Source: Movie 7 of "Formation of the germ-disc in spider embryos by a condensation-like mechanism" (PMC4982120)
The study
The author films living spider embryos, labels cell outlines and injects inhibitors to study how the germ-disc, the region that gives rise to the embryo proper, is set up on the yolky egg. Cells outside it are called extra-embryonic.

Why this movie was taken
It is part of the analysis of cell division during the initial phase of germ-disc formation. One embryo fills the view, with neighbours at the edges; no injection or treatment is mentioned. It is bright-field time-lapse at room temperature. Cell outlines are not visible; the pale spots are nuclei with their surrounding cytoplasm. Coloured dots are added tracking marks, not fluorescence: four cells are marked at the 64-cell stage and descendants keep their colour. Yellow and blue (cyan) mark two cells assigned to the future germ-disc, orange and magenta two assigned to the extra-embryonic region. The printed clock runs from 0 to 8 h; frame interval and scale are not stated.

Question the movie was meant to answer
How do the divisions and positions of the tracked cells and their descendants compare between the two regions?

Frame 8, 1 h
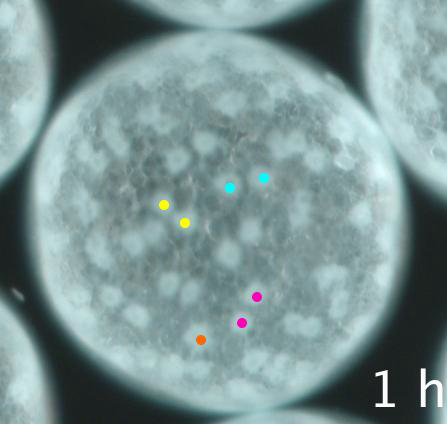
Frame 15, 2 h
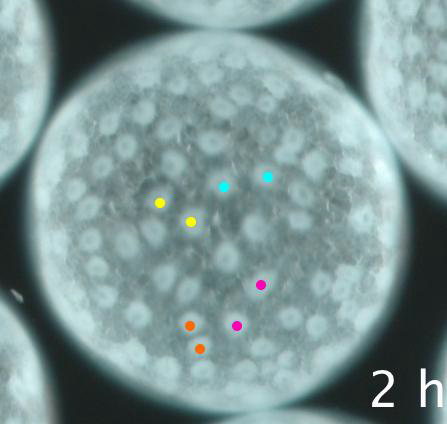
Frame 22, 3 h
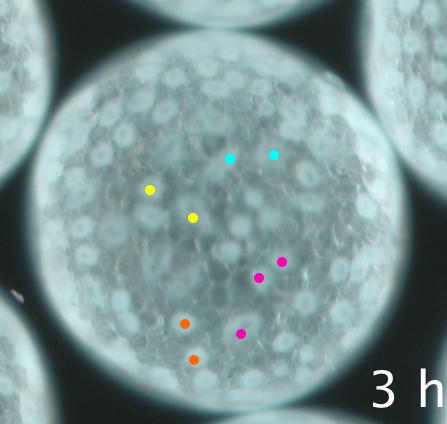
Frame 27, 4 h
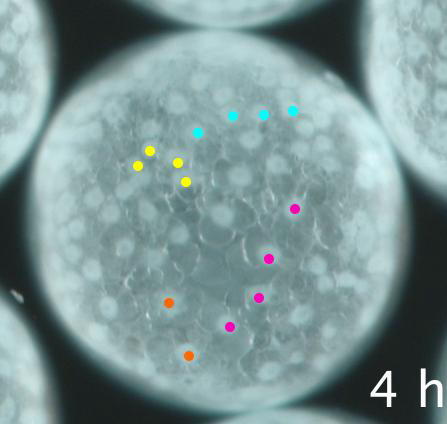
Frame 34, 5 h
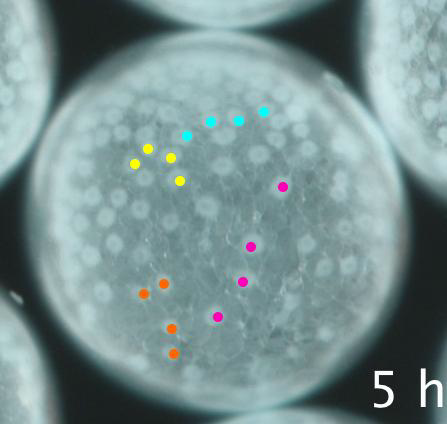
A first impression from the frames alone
Cyan and magenta clones become chains by dividing along nearly the same axis twice, while yellow forms a compact group. The notes describe the cyan row and magenta chain mainly through later gathering or stretching. The frames show that division direction sets these shapes at birth. Both second-round cyan divisions lie close to the line of the first, giving four cells in a file. Both second-round magenta divisions also roughly repeat the first axis. In yellow, the outer cell divides nearly across the first axis and the inner one obliquely, giving a cluster. Orange has one cell divide across and one along. In the third round the four upper magenta daughters separate across the chain. Successive divisions often alternate by about 90 degrees when cells follow their long axis, so repeated coaxial divisions suggest stretched cells or a spindle cue. The cyan file runs roughly along the edge of the later crowded field, so oriented division could help shape that edge. Four clones cannot show a regional rule, because one clone from each region forms a chain.

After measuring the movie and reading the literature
Chained spider-embryo cell families fit chance division angles
In one spider embryo two of four marked cell families form rows because their cells divided twice in roughly the same direction, but 38 divisions in two embryos show no detectable tendency to repeat the previous direction.

What cannot be tested comes first. Cell outlines are invisible, so the proposed cause, stretched cells or a spindle cue, is untested. Only two germ-disc clones exist, in one embryo.

The description holds. I rebuilt the four marked families and measured division axes on a fitted sphere. All four second-round cyan and magenta divisions lie within 36 degrees of the mother's axis (6, 22, 36, 5). Yellow divides at 36 and 88 degrees, orange at 14 and 85. One magenta division is therefore no closer to the earlier axis than the yellow one described as oblique. Curvature changes the cyan angles by only 1 to 3 degrees.

The two chains exist as soon as four cells exist: about nine and seven times longer than wide, against about three in the others. Later movement adds to this. Magenta's spread grows from 41 to 68 pixels, and the cyan line turns by about 20 degrees while yellow barely turns. Third divisions broaden both chains, and four upper magenta daughters do separate across theirs.

A coaxial rule is not supported. In Movie 8, a different embryo, one of four extra-embryonic clones with a measurable second round is near-coaxial. Across both movies 38 divisions average 45.5 degrees, with 13 at or below 30 and 13 at or above 60, as random directions give. Measuring one frame later, against the current sister line, or away from the rim gives the same answer. At least two chains in four clones is expected about once in eight.

Some measurements go the other way. Four of four cyan and magenta divisions at or below 36 degrees has a chance of 2.6%, although those clones were chosen after seeing them. This movie leans low and Movie 8 leans high, with a near-significant excess of high angles when its magenta clone is included (p 0.09), so pooling could hide opposite biases. The movies do not differ significantly, but eight divisions each give limited power.

The disc-edge proposal is weak: the file reaches the edge's orientation only later, and unmarked small cells lie beyond it.

The paper counts divisions; Fig. 4 shows the clone shapes without comment. Figs S1-S3 give no division angles. The nearest opened study, in ascidians, explains successive axes by measured cell shape. What remains new is a small angle distribution for the spider blastoderm: a true description, most simply explained by chance, with a weak or local cue not excluded.

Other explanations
1. A long-axis or tension cue orients cyan and magenta. About 22%. For: 4 of 4 second-round divisions at or below 36 deg (post hoc 2.6%); 1 of 2 coloured cells in Fig. S1g is clearly elongated and appears, by eye, to divide lengthwise. Against: pooled angles look random; yellow and orange have 2 of 4 above 80 deg. Untested: cell shape and tension. A long-axis rule is compatible with random angles to the previous axis.
2. Later gathering or stretching alone. About 4%. Against: 2 of 2 chains already have ratios 9.1 and 7.5 at birth. For a contribution: magenta's spread grows 41 to 68 px (frames 23-42), and cyan turns from 10 to 31 deg (frames 23-43) while yellow's axis barely turns (158 to 164 deg, frames 27-43).
3. Foreshortening or tracking artefact. About 4%. Sphere correction changes cyan by 1-3 deg; split nuclei are visible under the dots.
4. Divisions follow the future disc margin. About 5%. For: the final cyan axis, 34 deg, lies within the 5-38 deg spread of the brightness edge at 5 of 6 sampled points (the sixth, nearest cyan, reads 171). Against: cyan starts near 10 deg, and rows of unmarked small cells lie beyond it at frame 52. The edge was not measured at frame 23 and only one clone is near it.

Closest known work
Nearest: PMC5319837 (opened; ascidian). Spindles align with the long apical axis, within 30 deg in 88% of 149 divisions, some rotating about 90 deg and others staying nearly fixed. Same: what sets successive division axes in an early embryo. Different: cell shape was measured there, and the organism differs. Left as new: only the distribution of successive division angles in 38 spider blastoderm divisions.
PMC4982120 (source, opened): same clones, counts only.
PMC7082966 (opened, spider review), PMC9535882 (opened, same spider) and PMC3141654 (opened, Cupiennius): no division axes in the passages returned.
PMC6302072 (abstract only, Drosophila): boundary tension orients divisions perpendicular to the boundary, opposite to a margin-parallel cyan row.
PMC11194556 (abstract only): Hertwig's rule and an exception.

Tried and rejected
Unmarked lineages: nuclei blur and overlap; one central pair read by eye (about 71 and 8 deg) was left out. Regional rule: 1 chain and 1 cluster per region. Fixed 90 deg alternation: 13 of 38 at or above 60 deg, as chance predicts. Movie 8 red third round dropped (a cell appeared to split in consecutive frames); these angles were mostly high (55-74 deg), and including them (and counting magenta as third round) left third-round angles uniform (25 angles, mean 47.5, p 0.93). Movie 8 magenta was counted with round two; without it n = 16, mean 46.2, p 0.91. Movie 3 supplied no usable cell shape. One test script stopped with an error and its remaining tests were rerun.

